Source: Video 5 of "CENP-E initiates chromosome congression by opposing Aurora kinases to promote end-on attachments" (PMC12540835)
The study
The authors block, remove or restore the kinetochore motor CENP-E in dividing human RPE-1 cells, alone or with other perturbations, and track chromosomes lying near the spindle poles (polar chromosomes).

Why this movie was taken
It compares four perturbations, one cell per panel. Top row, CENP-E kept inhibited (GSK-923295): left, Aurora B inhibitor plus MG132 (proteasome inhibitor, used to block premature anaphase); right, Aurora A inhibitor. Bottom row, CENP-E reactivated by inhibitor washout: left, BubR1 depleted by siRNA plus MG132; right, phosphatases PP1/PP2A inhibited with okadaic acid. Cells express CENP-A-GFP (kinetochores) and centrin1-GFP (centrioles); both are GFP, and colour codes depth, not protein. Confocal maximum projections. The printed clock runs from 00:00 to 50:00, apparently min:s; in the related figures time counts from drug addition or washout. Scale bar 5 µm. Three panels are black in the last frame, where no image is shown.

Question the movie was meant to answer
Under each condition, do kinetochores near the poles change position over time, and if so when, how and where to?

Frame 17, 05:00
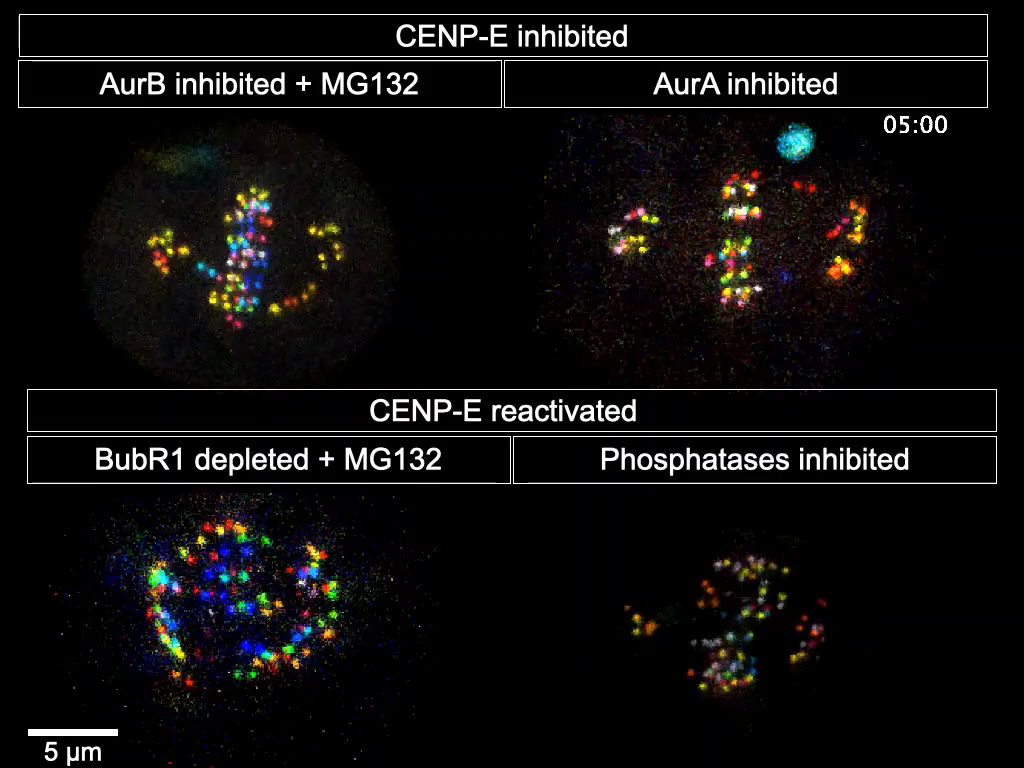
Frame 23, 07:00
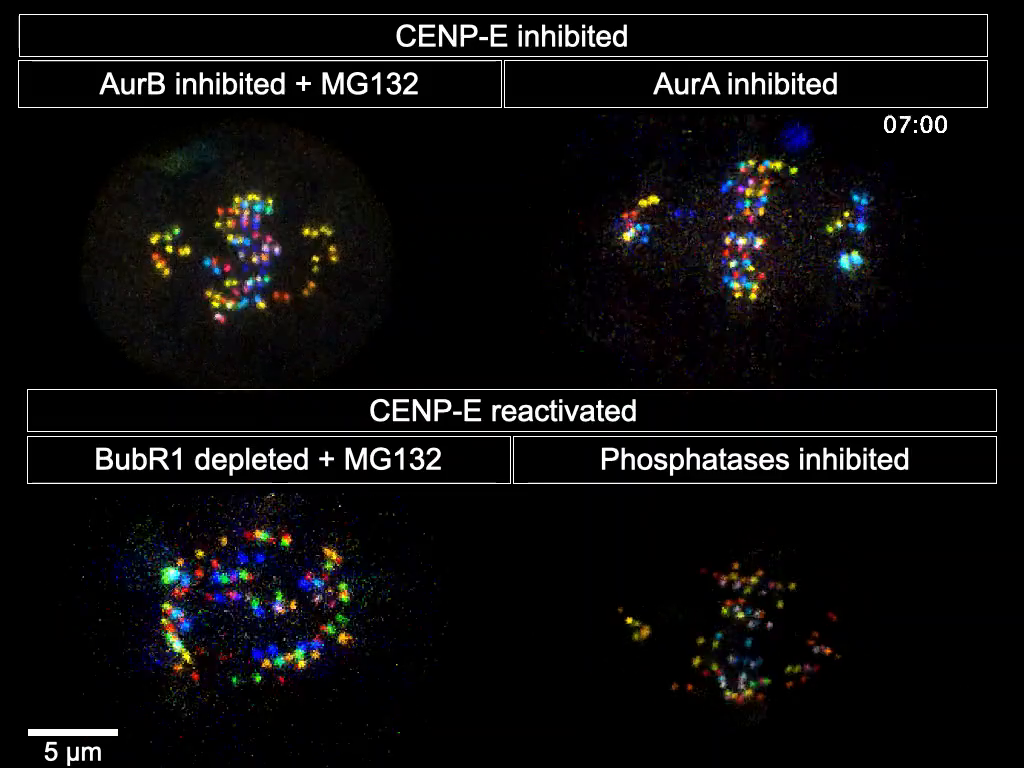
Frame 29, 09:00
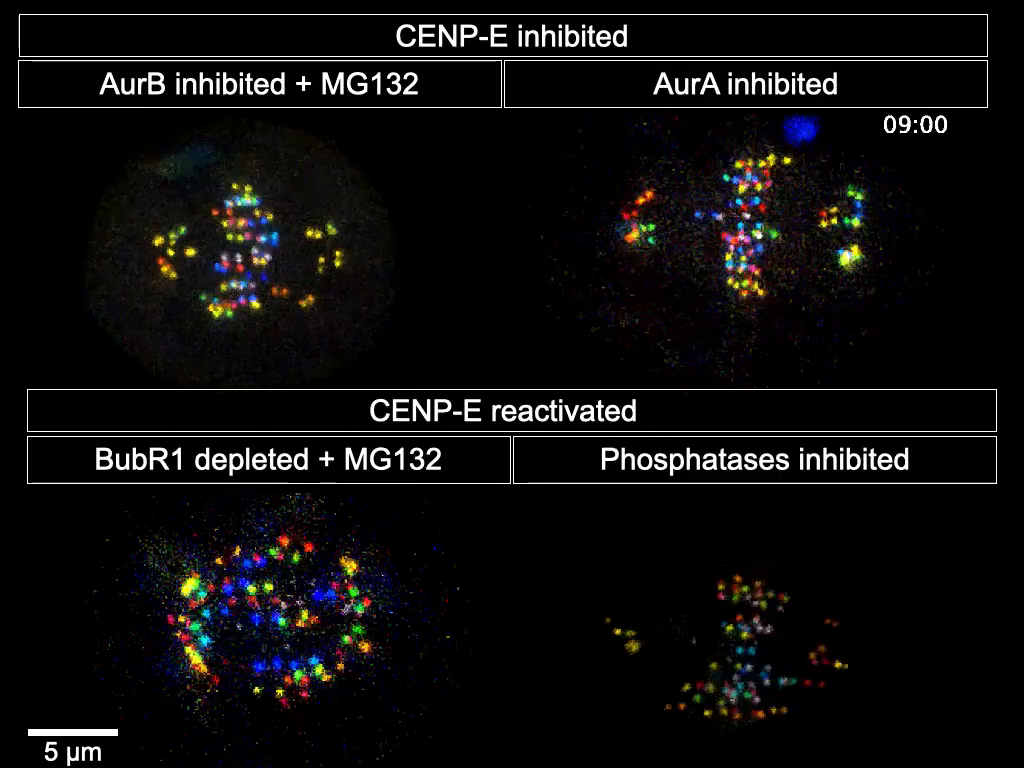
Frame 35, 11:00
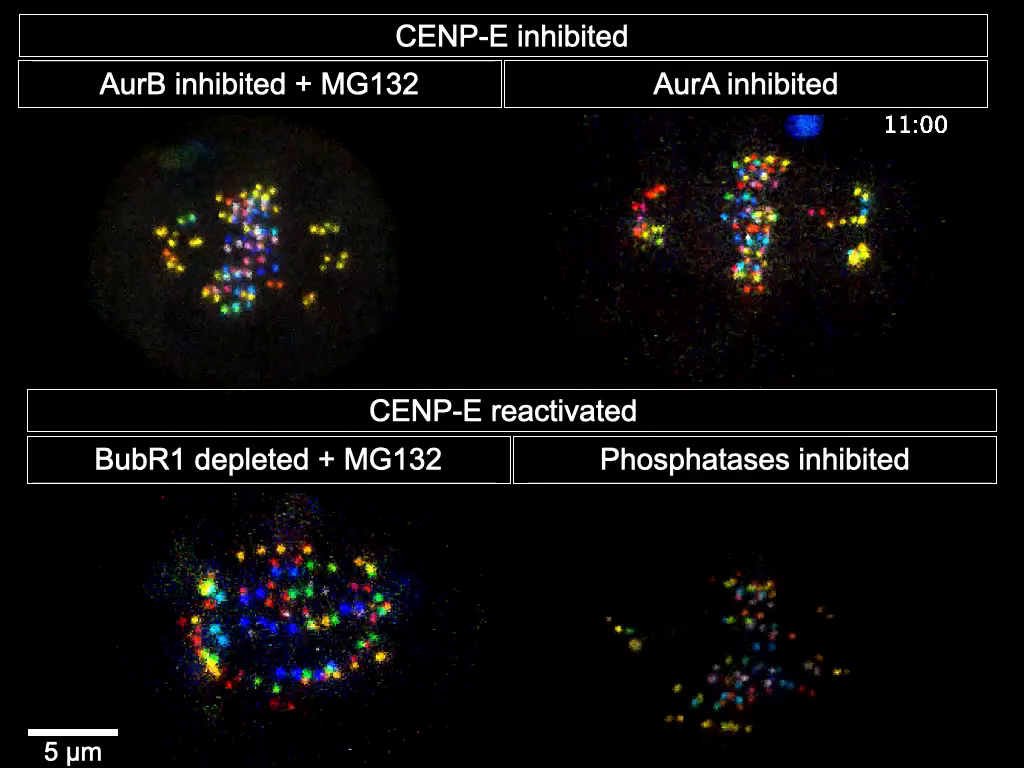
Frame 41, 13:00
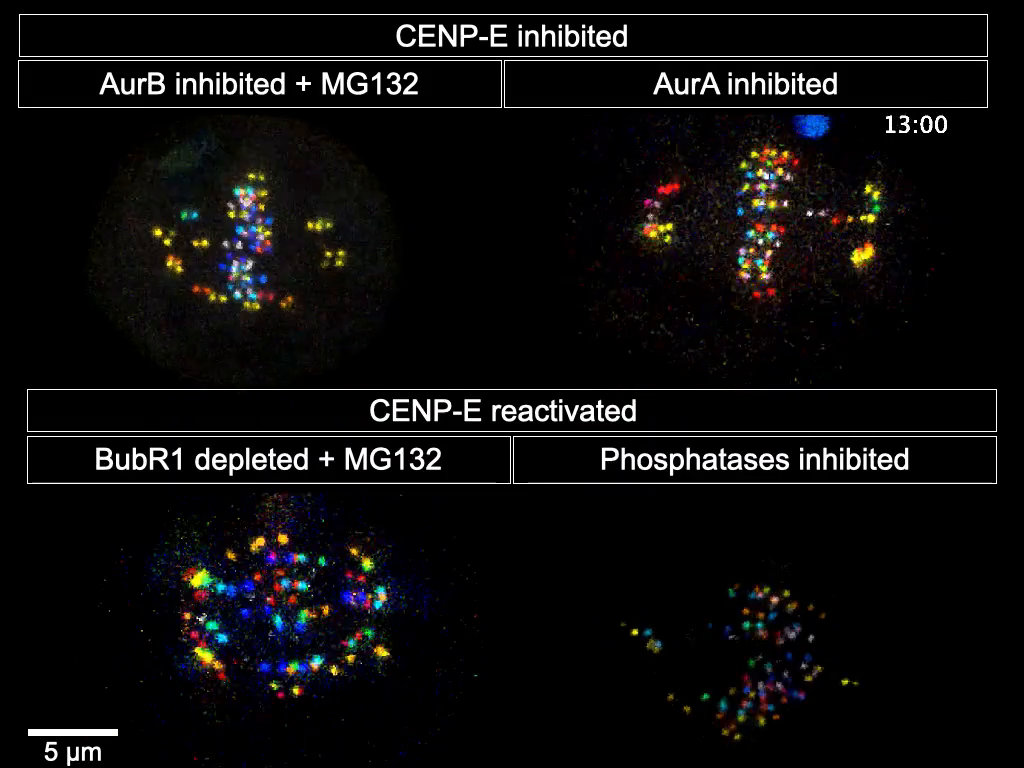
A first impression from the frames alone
Once moving, chromosomes without CENP-E activity seem no slower than chromosomes with CENP-E restored, so the start may be the limiting step. Seen: after waiting, single pairs cover about 1.5 µm (Aurora A-inhibited, 06:00-07:00, identity probable) and about 1.2 µm (Aurora B-inhibited, 12:00-13:00) in one minute. In the okadaic acid cell, tracked pairs gain roughly 1 µm over one to two minutes. What differs most is the waiting time at the pole. Inference: lower Aurora activity may remove a barrier to starting, with CENP-E not needed for the run itself. Very few runs were measured, the clock steps are about a minute, and okadaic acid may itself slow movement.

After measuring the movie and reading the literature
Chromosomes can run without the CENP-E motor
Chromosomes stuck near a spindle pole can still travel to the middle when the motor CENP-E is off; this movie has too few runs to show that they travel equally fast, but the source paper already measured that in many more cells.

Chromosomes left near the spindle poles can reach the middle without the motor CENP-E, but late. The first reader proposed that starting, not running, is the slow step. That is the published conclusion of this paper. This movie alone does not prove its speed half.

What speaks against it comes first. Two of five segments in the okadaic acid cell, where CENP-E is restored, are faster (0.87 and 0.96 um/min) than all ten runs in the two CENP-E-inhibited cells (0.24-0.70). The mean difference is -0.09 um/min with a range of -0.42 to +0.21, and its sign flips if those two segments are dropped. There is one cell per condition, the runs are hand-picked, and okadaic acid loosens the plate. Equal speed is therefore neither shown nor refuted here.

What is seen: with CENP-E inhibited, pairs do run. Five runs in the Aurora B cell average 0.34 um/min and five in the Aurora A cell 0.46. Of the reader's two fast steps, one stands: Aurora B, 12-13 min, 1.0 um raw and 0.8 um corrected. The Aurora A step at 6-7 min coincides with a depth-range change and should not be used. The waiting-time contrast is not clean: Aurora B pairs move within five minutes, while some okadaic acid pairs stay near a pole beyond 20. The BubR1-depleted cell forms no plate.

The other movies are clearer, though they contain no Aurora inhibition. Two of two reactivated runs have slopes near 0.45 um/min, with all polar pairs in by about 30 min. Four of four runs without active CENP-E have slopes of about 0.4-0.7, and the latest start near 98 min (read by eye).

The paper says all this. Its abstract separates initiation from movement. Fig. 1e,g and Supplementary Fig. 1 show run dynamics alike with and without CENP-E. Fig. 5 shows that Aurora inhibition releases polar chromosomes, with unchanged velocity for Aurora B. Fig. 6 and Supplementary Fig. 6 cover okadaic acid, and Methods warn that it breaks plates. The nearest other papers make the same split for centrioles (PMC12540731) and report congression in CENP-E-depleted cells (PMC4282051).

Untested here: individual dwell times, Aurora as the cause of starting, attachment state, and the force behind the run. Nothing is left as new.

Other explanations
1. Runs are faster with CENP-E. Two of five OA segments point this way, and this movie does not exclude it. Against: the same cell's other 3 segments are slow (0.19-0.26), the fast ones coincide with whole-spindle shifts, and in Videos 2-3 the two reactivated runs are not faster. The paper finds no significant difference, but gives no equivalence test. About 0.1-0.15 for a material difference.

2. Fast steps are artefacts. Likely for the Aurora A 6-7 min step; unlikely for the Aurora B 12-13 min step.

3. Okadaic acid or spindle motion distorts the comparator. Methods report expelled kinetochores and broken plates after acute okadaic acid; the plate loosens here. About 0.5 that it affects these numbers, in either direction.

4. Aurora inhibition speeds the run and masks a loss. About 0.1: with CENP-E inhibited alone, velocity is not significantly different (Figs 1e, 5e). For Aurora A no 6-min velocity plot was found, so this is untested there.

5. Aurora A inhibition shortens the spindle (Methods), so part of the approach may be geometry. Not separated.

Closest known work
Nearest: PMC12540835 (the source, opened), the same claim measured directly. Left as new: nothing beyond using okadaic acid as comparator, which here is inconclusive.

PMC12540731 (opened, passages): centrioles and Aurora A inhibit the start without CENP-E; congression velocity does not depend on centriole number. Same split, different perturbation.

PMC4282051 (opened, passages): sister pairs congress in CENP-E-depleted HeLa cells, attributed to depolymerisation-coupled pulling. No Aurora release.

PMC10474297 (opened, passages): Aurora A/B phosphorylate CENP-E and promote congression through it; run speed without CENP-E not compared in the passages read.

PMC5372006 (review; search opening only).

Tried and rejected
Automated polar-spot counts: too noisy in 2D as the plate widens. The first Aurora A count and drift were contaminated by box text and replaced. The first Video 3 kymograph had a wrong time axis and was rebuilt from the printed clock. The Video 2 control kymograph was unreadable. Dropping the two fast OA segments reverses the sign; this is reported as fragility, not used as a result.

